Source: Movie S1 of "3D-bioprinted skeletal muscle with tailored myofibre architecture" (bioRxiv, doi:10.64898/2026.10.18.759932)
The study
The authors bioprint C2C12 mouse myoblasts in a gelatine-fibrinogen bioink around sets of thin PDMS pillars, varying the print path and pillar layout, then culture the tissues in differentiation medium and test their structure and function.

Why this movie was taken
It is part of the functional test at day 14 of differentiation. Four tissues, labelled left to right Parallel, Fusiform, Bipennate and Circular after the muscle layout each was designed to imitate, were taken off their pillars and lay free in medium between two graphite electrodes. The caption gives electrical pulses at 1 Hz; the methods give a 4 ms pulse width and fields of 0.5, 1 or 1.5 V/mm, but which field is shown is not stated. Bright field, 1.25X, no fluorescent marker; tissue looks dark on a white background. Recorded at 25 frames per second; no clock is visible in the frames supplied, and the title card is not part of the recording. Scale bar 1 mm.

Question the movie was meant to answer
Does each tissue design respond to the electrical pulses, and if it moves, how and in which directions?

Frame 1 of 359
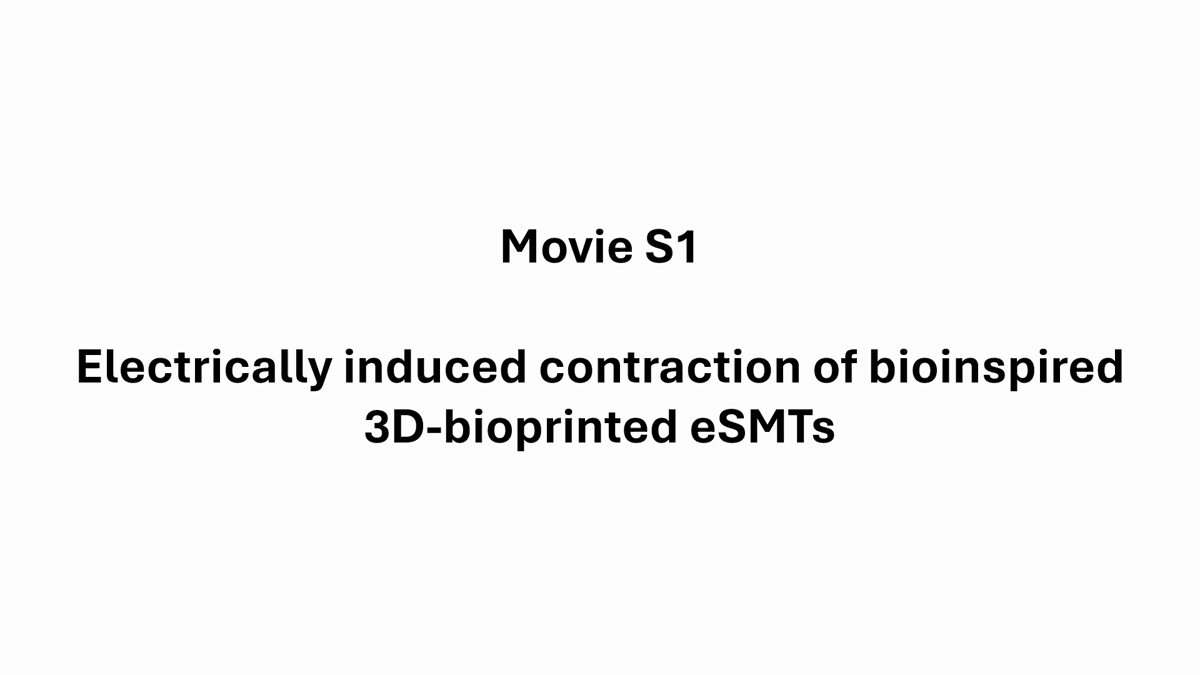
The system is four engineered skeletal muscle tissues grown from C2C12 mouse myoblasts. In differentiation medium such cells leave the cell cycle, align and fuse into multinucleated myotubes, which assemble sarcomeres. In the bioprinted tissues, the gelatine-fibrinogen matrix carries the cells, and the pillars resist their pull; in other engineered muscle, that passive tension guides myotube alignment, so print path and pillar layout should set the direction of force.

These cultures have no motor nerve, so the field pulse has to stand in for it. In skeletal muscle generally, a strong enough pulse depolarises the membrane and opens sodium channels; voltage sensing by Cav1.1 then makes RyR1 release calcium from the sarcoplasmic reticulum. Calcium frees actin for myosin, and SERCA pumps the calcium back. At 1 Hz, mature myotubes should have time to relax, giving separate twitches rather than tetanus. Off their pillars, the tissues can shorten or bend freely, so movement will report myotube direction and coupling through the matrix, though not force directly.

The state of the tissues cannot yet be judged: this frame is only the title card, which announces electrically induced contraction. Whether each design twitches, and along which axis, remains to be seen.

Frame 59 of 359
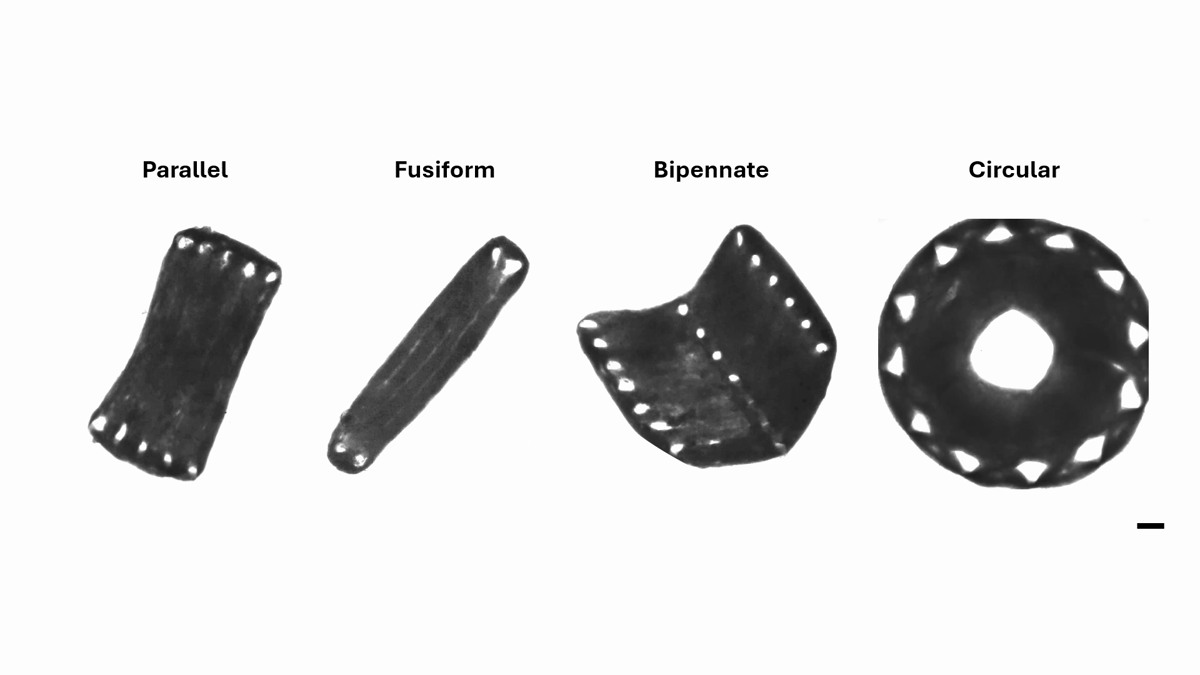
The four tissues come into view as cohesive muscle-like sheets and bundles that keep their designed layouts off the pillars, each still carrying the holes the pillars left. Cells and matrix have probably compacted into a load-bearing whole. The Parallel tissue is narrowed between its two rows of holes, as expected when cells pull a gel inward against fixed ends. Fine streaks run end to end in Parallel and Fusiform, suggesting myotubes aligned along the axis of passive tension, though unlabelled bright field cannot separate myotubes from printed matrix strands.

In Bipennate, two wings meet at a central row of holes, and streaks in one wing run obliquely toward that seam, as in a pennate muscle. Circular forms a ring around an open centre, its pillar holes drawn into angular shapes, probably by residual tension or the print path.

One frame cannot distinguish rest from contraction. If myotubes follow these layouts, twitches should shorten Parallel and Fusiform lengthwise, draw Bipennate's wings toward the seam and narrow Circular's opening; the crop clips Circular's rim, so its opening is the better gauge.

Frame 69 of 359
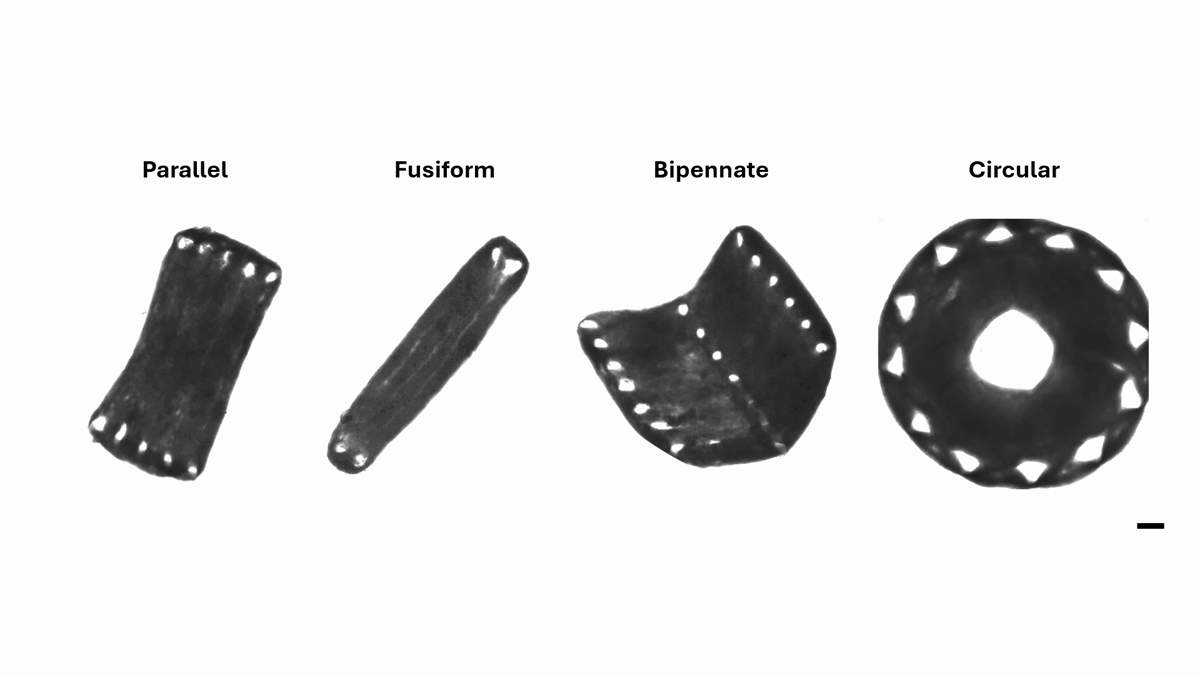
The four tissues hold still for about 0.3 s, most likely because their myotubes are at rest before a pulse. Parallel, Fusiform and Circular's opening keep their sizes to within about a tenth of a percent. Only in the last frame do Bipennate's outer tips begin to edge toward each other, by about 0.2%, which may be the first sign of a response. Some frames repeat the previous image, so one frame is nearer 33 ms than 40 ms.

This stillness does not show that the tissues are unresponsive. At 1 Hz the interval covers less than half a cycle, and twitches in engineered muscle generally last only a few tenths of a second, leaving a long quiet phase in which SERCA has returned calcium to the sarcoplasmic reticulum and cross-bridges have let go. A fused, sustained contraction would look still too, but is unlikely at this pulse rate.

There is no sign of spontaneous twitching here, so the shapes before that last frame can serve as a resting baseline, set by passive tension in cells and matrix.

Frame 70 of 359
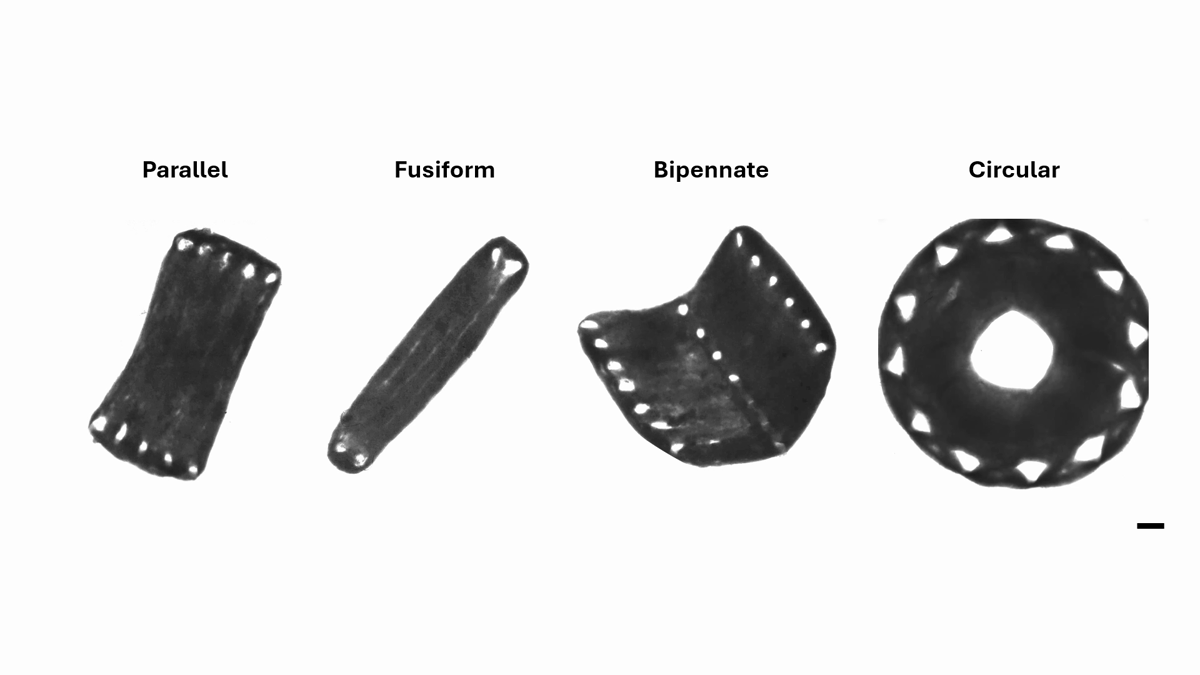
All four tissues begin to contract in this single frame step. Circular's opening loses about 2% of its area, and Parallel's two rows of holes come about 0.7% closer together. Fusiform shortens by about 0.3%, and Bipennate's outer tips, already edging inward, draw in by about another 0.3%. These changes are small but well above the steadiness of the resting baseline, and each runs in the direction its layout predicts.

Many myotubes in each tissue have therefore probably been excited almost together, as one pulse would do. In skeletal muscle generally, a 4 ms pulse triggers calcium release within milliseconds, while shortening builds over tens of milliseconds as cross-bridges form and stretch the elastic elements in series with them. Fusiform's slower start could mean more slack to take up. The four were probably filmed separately and lined up afterwards, however, so the order in which they start says little. Without a stimulus marker, the pulse itself cannot be placed.

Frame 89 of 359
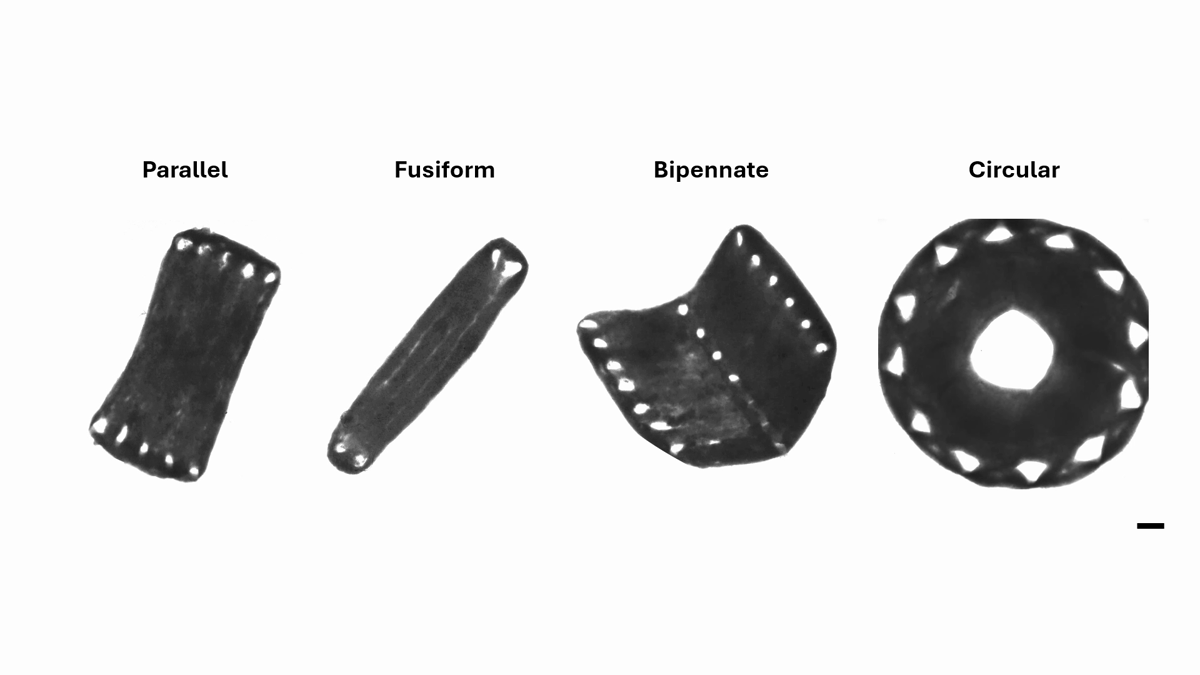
All four tissues complete the rise of a first twitch and then mostly relax. Within about 0.1 s of onset Fusiform shortens by about 2.5% and Parallel by about 1.5%, both lengthwise. Bipennate's two rows of outer tips close in by about 0.7% on a still seam, and Circular's opening loses about 4% of its area. Each tissue then returns more slowly over the next few tenths of a second. Fusiform, the slowest, has regained only about three quarters of its shortening by the end.

Probably a pulse released calcium in many myotubes nearly together, and recovery followed as SERCA cleared it and the strained matrix recoiled. Pull along the streaks in Fusiform and Parallel suggests aligned myotubes. Bipennate narrowing from both sides fits oblique fibres, and Circular narrowing equally in width and height fits circumferential ones. Fusiform's upper end moves more than twice as far as its lower, which may be held by friction with the dish. Parallel also pivots by about 0.6°.

Circular's opening regains about half its loss in one frame, so images are probably missing from this recording and the twitch may have been longer. A 1 Hz pulse should repeat it about one second after this onset.

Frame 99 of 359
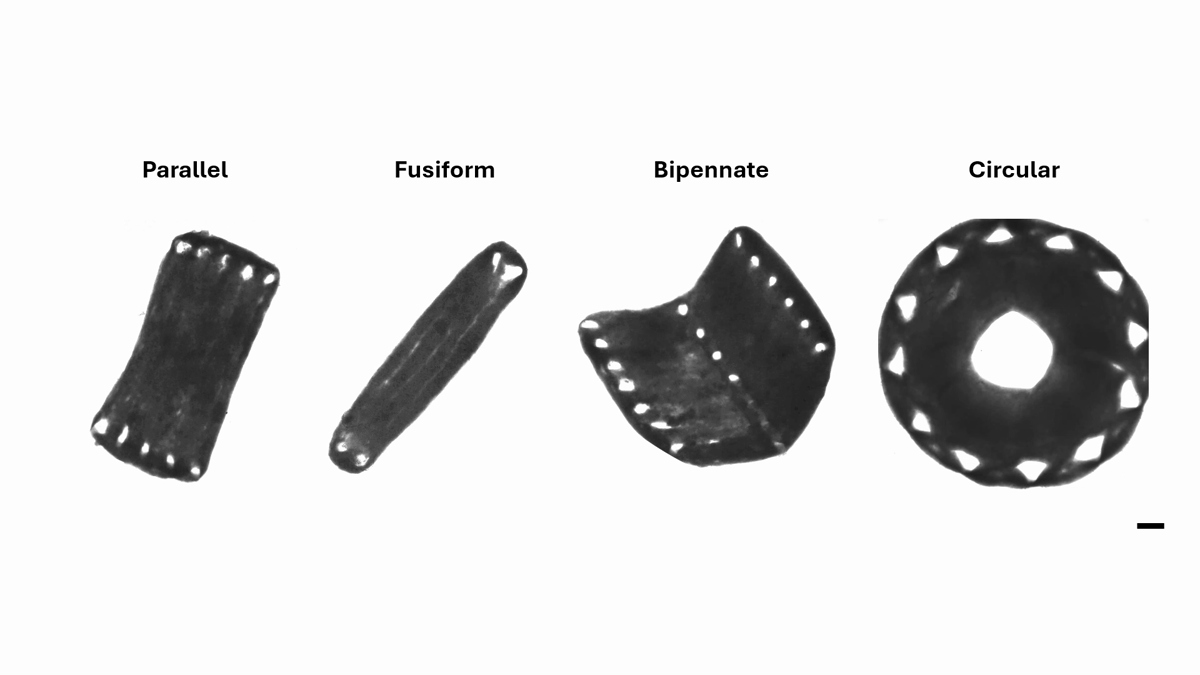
The tissues enter a second twitch after a quiet phase in which Fusiform is still slowly lengthening. Circular and Bipennate have about reached their peaks. Circular's opening is about 4% smaller in area than just before, with the holes around it pulled toward the centre from every side. Bipennate's outer tips are about 0.8% closer while its seam stays put, as oblique myotubes pulling on a common line would do. Parallel has shortened by about 1.4%, mainly as its upper row of holes is drawn toward the lower, and Fusiform by about 2% and still going, with both ends pulled along the streaks.

The size and direction repeat the first twitch in every tissue, so pacing is the likeliest cause, most simply by calcium release synchronised across many myotubes. In flat C2C12 cultures pulsed at 1 Hz, contraction and calcium both follow the pulses (PMC3534077). The onset comes 26 to 27 frames after the first, somewhat less than a second. That early arrival may reflect images missing from the first twitch. Bipennate and Circular start about two frames before Parallel and Fusiform, which could come from how separate recordings were aligned rather than from faster muscle.

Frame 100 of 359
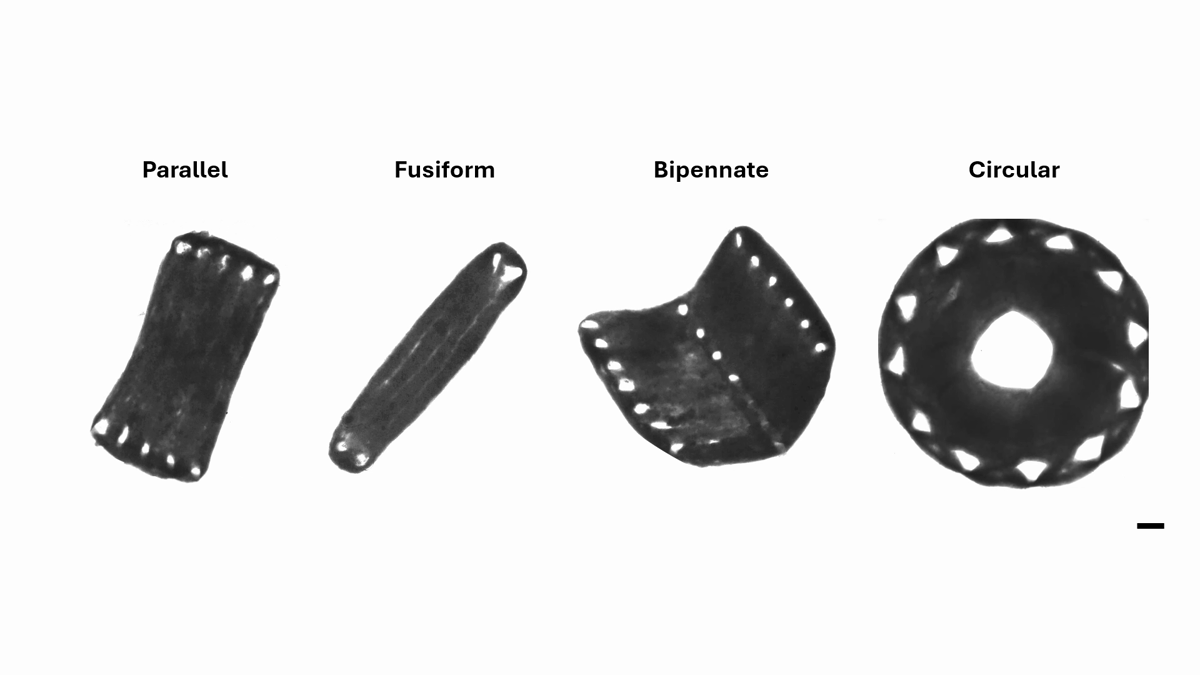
The tissues are at different points near the peak of the same twitch. Over this single frame step Fusiform still shortens by about 0.4%, and Parallel by about 0.1%. Bipennate's tips and Circular's opening, already drawn in, have stopped narrowing and have perhaps just begun to give way, changing by only about 0.1% or less.

In Bipennate and Circular, cross-bridge pull is probably now balanced by elastic resistance from matrix and myotubes, while SERCA has begun lowering calcium. In Fusiform, force still exceeds that resistance plus drag or friction with the dish, so its free end keeps creeping along the streaks, more slowly than in the initial pull. A fast rise that slows into a peak fits a twitch better than drift. The difference in phase may be biological, but separately aligned recordings would give the same picture. Return toward the resting shapes over the next few tenths of a second would be the test.

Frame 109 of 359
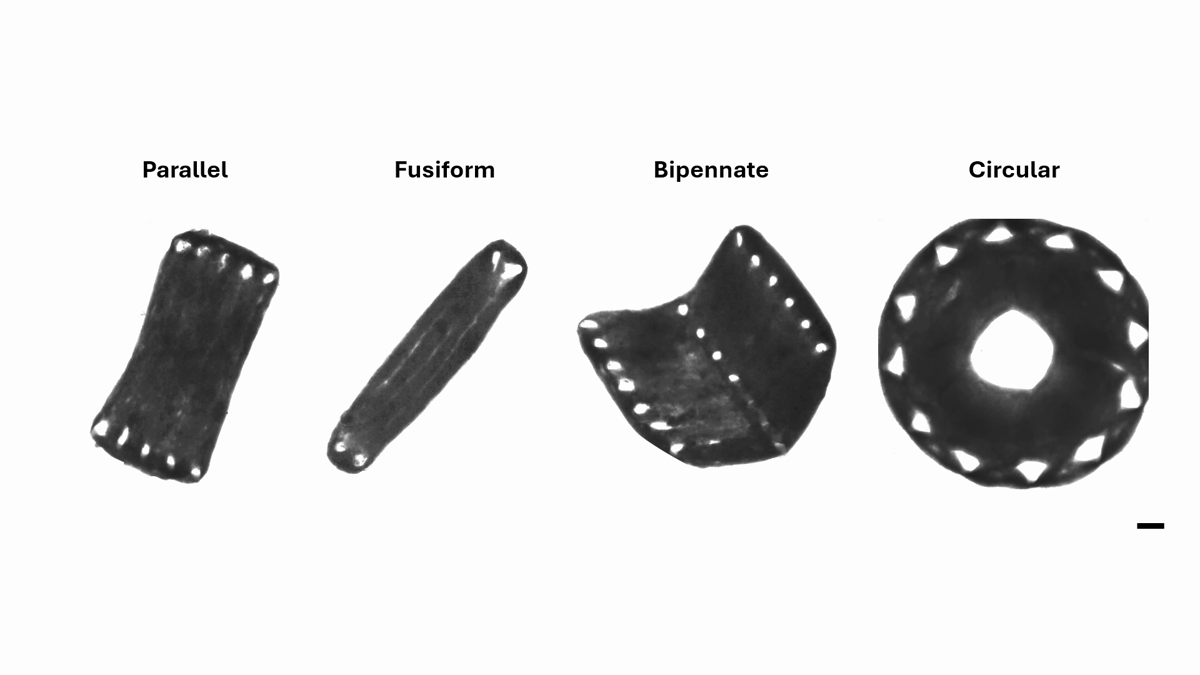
All four tissues relax from the second twitch. After two or three frames near peak, Fusiform relengthens by about 1.3% in roughly 0.2 s, gradually and without a jump, and Parallel's rows of holes move apart by about 1%. Circular's opening regains about 3% of its area and Bipennate's outer tips move back out by about 0.5%, with the seam still in place. Circular is thus further through its recovery than Fusiform, which is only about halfway.

Both ends of Fusiform move outward along the streaks, so the less mobile end is slowed rather than fully anchored by friction. Each movement reverses the earlier inward one, which makes drift an unlikely explanation.

Probably SERCA is lowering calcium, cross-bridges are detaching, and the strained matrix is pushing the tissue back out. Drag and viscoelasticity may slow the long, loose Fusiform and Parallel tissues more than the closed ring. Parallel also pivots by a further third of a degree as it relaxes. Separate relaxation fits twitches rather than fused contraction. A third twitch about one second after the second would test pacing.

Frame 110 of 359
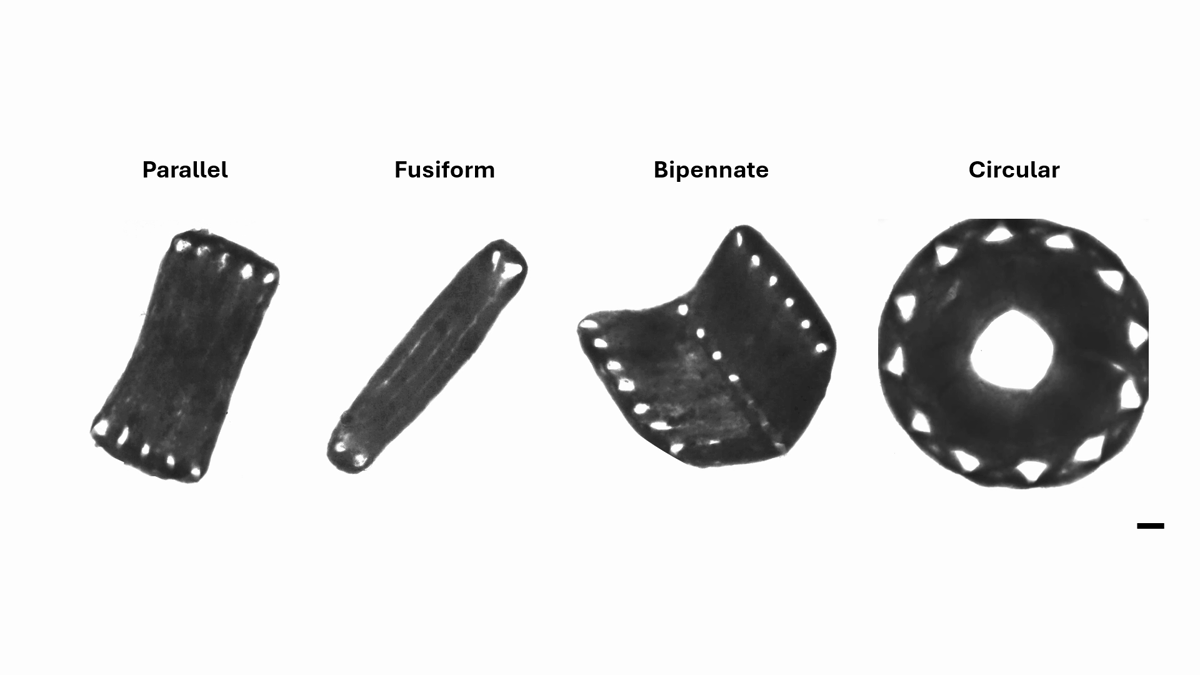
The tissues are in the slow tail of relaxation. Over this single frame step Fusiform lengthens by a further 0.2%, and Parallel's rows and Bipennate's tips move apart by less than 0.1%. Circular's opening does not measurably change. No tissue is being pulled inward, so the twitches are separate events with a recovery phase between them.

By now, about 0.4 to 0.5 s after the second twitch began, SERCA has probably cleared most of the released calcium and few cross-bridges still pull, leaving the remaining recoil mainly to the viscoelastic matrix working against drag. Fusiform, the slowest to recover, is still more than 1% short of its first resting length, while Circular is within about 1% of its starting area. If 1 Hz pacing holds, the next shortening should begin roughly half a second from now.

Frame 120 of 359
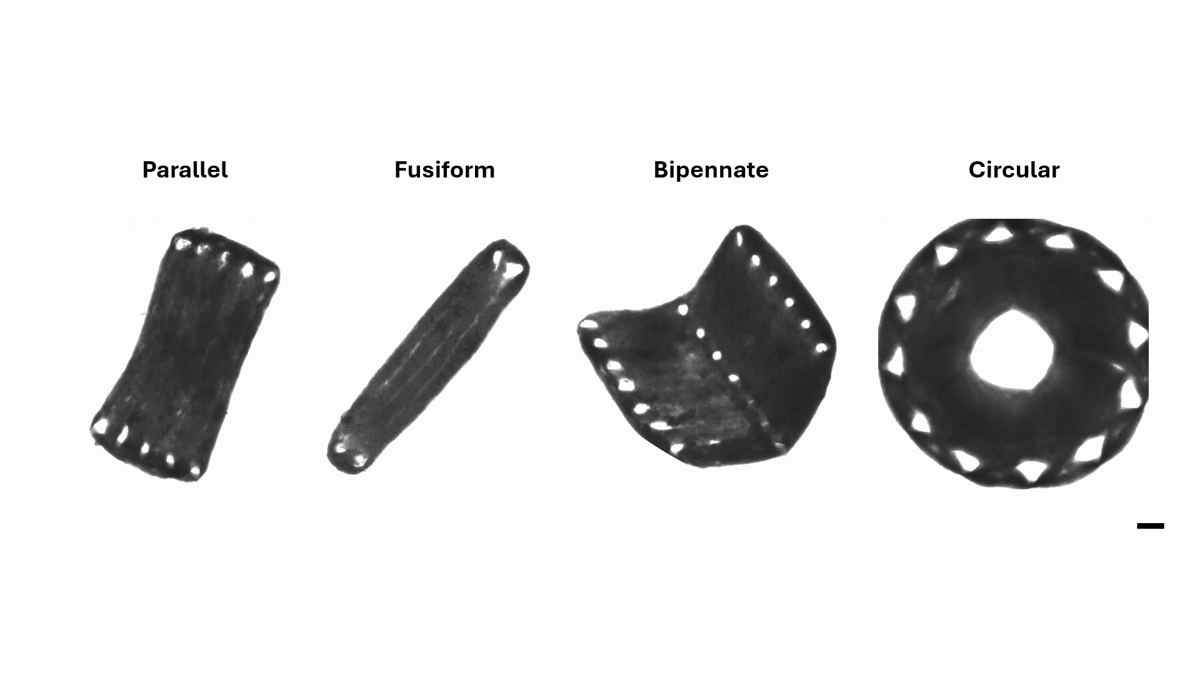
Parallel and Fusiform are finishing their relaxation from the second twitch. Over about 0.3 s Fusiform relengthens by about 0.7%, slowing as it goes, with its upper end creeping outward along the streaks, and Parallel's rows of holes separate by about another 0.3%. Circular's opening regains a last 0.4% of its area, and Bipennate's tips move by less than 0.1% and are already level.

The slowing creep probably reflects few remaining cross-bridges and delayed recoil of the viscoelastic matrix against drag, with most calcium already back in the sarcoplasmic reticulum. Return is not quite complete. Fusiform and Circular's opening remain about 0.6 to 0.7% below their starting length and area, and Parallel and Bipennate about 0.2% below their spacing. Friction with the dish, slow matrix or some residual tension could each hold them there. No new shortening interrupts the recovery, so the twitches remain separate. If the pulses come at 1 Hz, the third twitch should begin within the next few frames.

